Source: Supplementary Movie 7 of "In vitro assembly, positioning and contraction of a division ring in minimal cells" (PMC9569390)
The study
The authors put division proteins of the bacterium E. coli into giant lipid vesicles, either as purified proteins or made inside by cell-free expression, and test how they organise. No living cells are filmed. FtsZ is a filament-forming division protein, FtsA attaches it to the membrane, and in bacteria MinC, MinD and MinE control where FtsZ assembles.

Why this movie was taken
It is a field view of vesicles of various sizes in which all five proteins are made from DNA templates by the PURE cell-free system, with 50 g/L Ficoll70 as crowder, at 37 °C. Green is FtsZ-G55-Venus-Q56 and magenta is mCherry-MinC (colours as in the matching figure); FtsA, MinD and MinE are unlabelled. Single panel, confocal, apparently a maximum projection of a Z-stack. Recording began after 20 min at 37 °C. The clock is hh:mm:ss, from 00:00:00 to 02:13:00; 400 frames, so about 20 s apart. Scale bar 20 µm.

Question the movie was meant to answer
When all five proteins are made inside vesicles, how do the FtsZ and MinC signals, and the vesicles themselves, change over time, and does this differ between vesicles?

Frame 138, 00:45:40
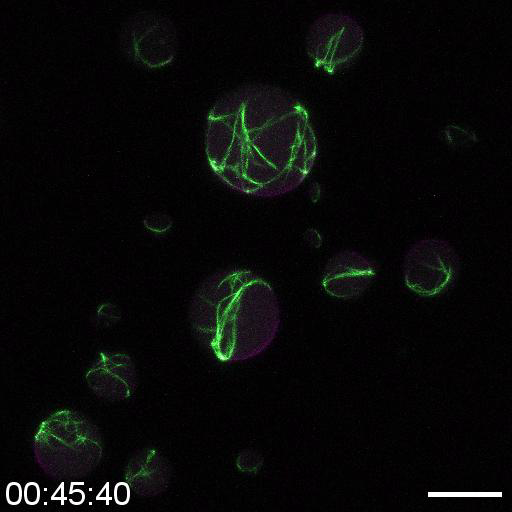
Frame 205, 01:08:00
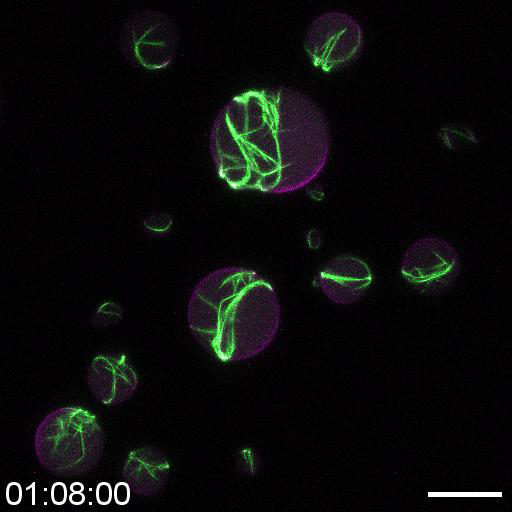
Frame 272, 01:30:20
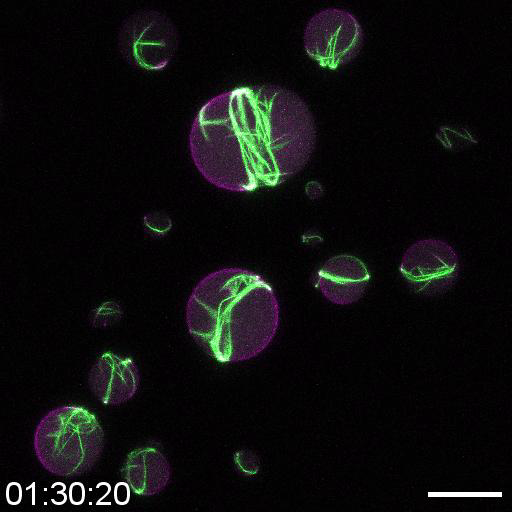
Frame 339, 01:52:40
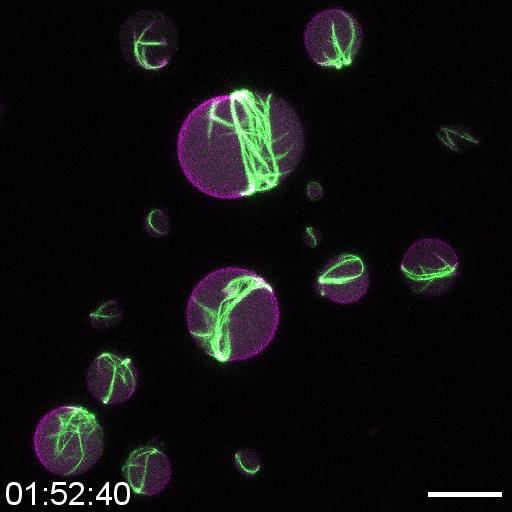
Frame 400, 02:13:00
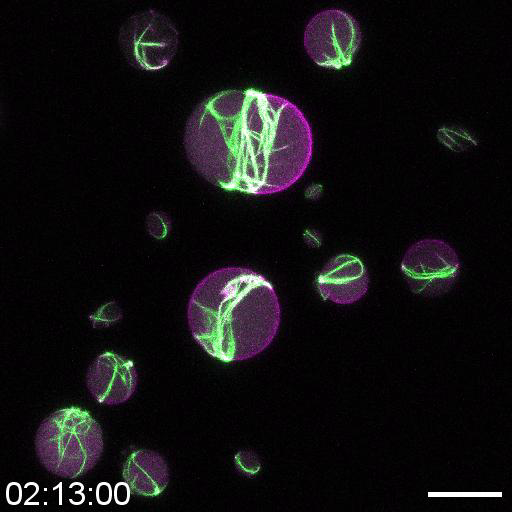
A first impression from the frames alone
Vesicle lobes swap size across an FtsZ belt with each Min cycle. Seen: the FtsZ band stays near the same place while the lobe holding mCherry-MinC bulges. Late in some MinC visits (frames 343, 377) that lobe is large and round and the band sits near the opposite edge. In other phases (frames 297, 308, 400) the vesicle is elongated and the same lobe is smaller. Known: Min proteins can reversibly deform giant vesicles. Inference: periodic Min binding changes membrane area or tension on one side while the belt holds the middle, so lumen contents and membrane would be pushed back and forth through the belt. A reaction-diffusion cycle would then do repeated mechanical work across a division-like belt. The projection cannot exclude tilting of a flattened vesicle.

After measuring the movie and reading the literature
Protein waves swap vesicle lobes across a belt
In one large artificial vesicle a belt of the division protein FtsZ stays put while, with every back-and-forth of the Min proteins (about 70 s), roughly a quarter of the vesicle's estimated volume shifts from one side of the belt to the other and back.

What cannot be tested comes first. Nothing in these files shows that the FtsZ belt causes the effect or that work is done across it: there is no tracer, no force measurement and no matched vesicle without FtsZ. The finding rests on one vesicle. A second vesicle in the field also had FtsZ bundles and oscillating Min (frames 82-107), and it moved only about 1 px, in phase with brightness. So 1 of 2 shows the swap.

In that one vesicle the observation is firm. FtsZ lies across the middle while Min swings from end to end. In projected fluorescence both ends of the outline shift together by about 9 px SD while the band hardly moves (0.7 px, frames 240-330). Movie 8 shows the same vesicle in single-plane DIC, independent of MinC brightness. There the neck stays with the band, estimated total volume varies by less than 2%, and the left-lobe share cycles between about 40% and 65%, later 45% and 73%. That is roughly 4 pL per half-cycle, assuming rotational symmetry.

The exchange has the Min period (67 s, later 76 s), coherence near 1, and lags MinC by about a quarter cycle: a lobe grows while it holds MinC and is largest as MinC leaves. With under four frames per cycle the lag is coarse.

Tilting was the reader's main worry. A rigid tilting peanut would keep the belt central; instead the outline slides past it, and the belt's half-width is steady (SD 0.66 px). Half-width does correlate with lobe share, strongly after frame 336 (-0.86), so some tilt probably accompanies the swap. Stage drift fails because neighbours are still. What pins the belt is unknown.

Motion starts near frame 133, when Min begins and FtsZ is still a mesh, so the belt does not start it. Two Min-only vesicles in Movie 5 shift 1.4-2.2 px SD at zero lag, perhaps not at all, but they are smaller and rounder. Spare membrane area is as good a reason for the large amplitude as the belt.

The paper partly reports it: the Movie 8 legend says the vesicle 'slightly moves back and forth' with Min, and the reply to a reviewer attributes this to Min force. Fig. 4 and Supplementary Figs. 7 and 8 treat rings and lasting constriction, not periodic exchange. Periodic Min-driven deformation, phase-shifted to MinC, is published without a belt (PMC6823393); PMC7986748 covers Min mechanical work, PMC11607352 a sustained actomyosin furrow. What remains new is the measured exchange across an FtsZ belt, in one vesicle: a new case of a known effect.

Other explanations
(a) Tilting of a flattened or peanut-shaped vesicle (about 8% as main cause). A rigid peanut tilting about its waist keeps the belt central in the silhouette; here both edges move together (9-10 px SD) past the belt. Band half-width SD is 0.66 px in 240-330. For tilt: half-width correlates with lobe share (-0.58 in 240-330; -0.86 in 336-400, SD 1.57 px), and the T-shaped arm folds toward the belt when the left lobe is large. A small tilt or local rotation probably accompanies the swap.
(b) Sliding or rolling on the glass with the belt held, by Min-dependent adhesion (about 15%). Bulk translation alone fails because the belt is inside the vesicle yet does not move with the outline. What pins the belt is unknown.
(c) Brightness-biased outline. Predicts zero lag, as in Movie 5 (SD 1.4-2.2 px) and the second vesicle. Cannot explain the DIC outline. Rejected as main cause in the large vesicle, not in those two cases.
(d) Drift or stage jerk. Neighbours are still. Rejected.
(e) Spare membrane area or vesicle size, not the belt, sets the amplitude (about 50%). Consistent with growth of the motion as the vesicle elongates; not separable here.

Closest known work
PMC9569390 (source; opened): synchronous back-and-forth movement of this vesicle, with Min force as the offered reason. Differs: described as movement, not lobes trading volume past a fixed belt.
PMC6823393 (Godino 2019; opened), nearest other paper: cell-free MinDE drives periodic reversible liposome elongation, phase-shifted to the MinC signal, also near isotonic conditions. Differs: no FtsZ belt in those liposomes and no lobe exchange in the passages read.
PMC7986748 (Fu 2021; opened): Min oscillations reversibly deform membranes and do work against restoring forces; flat stacks and tubes, no belt.
PMC11607352 (2024; opened): actomyosin ring placed by MinDE, two lobes with continued pole-to-pole oscillation and sustained furrow, and MinDE-induced blebs; no periodic lobe-volume exchange in the passages read.
Litschel 2018 and work on shape oscillations with necks: not opened, leads only (a check did not find the latter).
Left as new: the measured exchange across an FtsZ belt, its size and its phase, in one vesicle.

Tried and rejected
First fluorescence crop cut the vesicle top; redone. Rim MinC from the fluorescence mask gave unstable phase; replaced by intensity along the DIC outline. Lobe period in frames 160-230 (1138 s) reflects belt drift; not used. The -0.99 correlation between lobe volumes is partly built in; not used. Band-left edge in a check is contaminated by the side arm; half-width from Movie 8 used. Tracking of Movies 2 and 4 mostly failed; redone roughly in a check. Objects at the lower edge of Movie 5 are probably captions; some Movie 5 static vesicles also have SD above 1 px early on. My first report used the second vesicle only as a static control; Supplementary Fig. 7a showed that it oscillated first, so it was retested and it weakens the belt claim. I also dropped a comparison to Min-only vesicles 'of similar period and size': their period was not measured and they are smaller (97-103 against about 134 px).

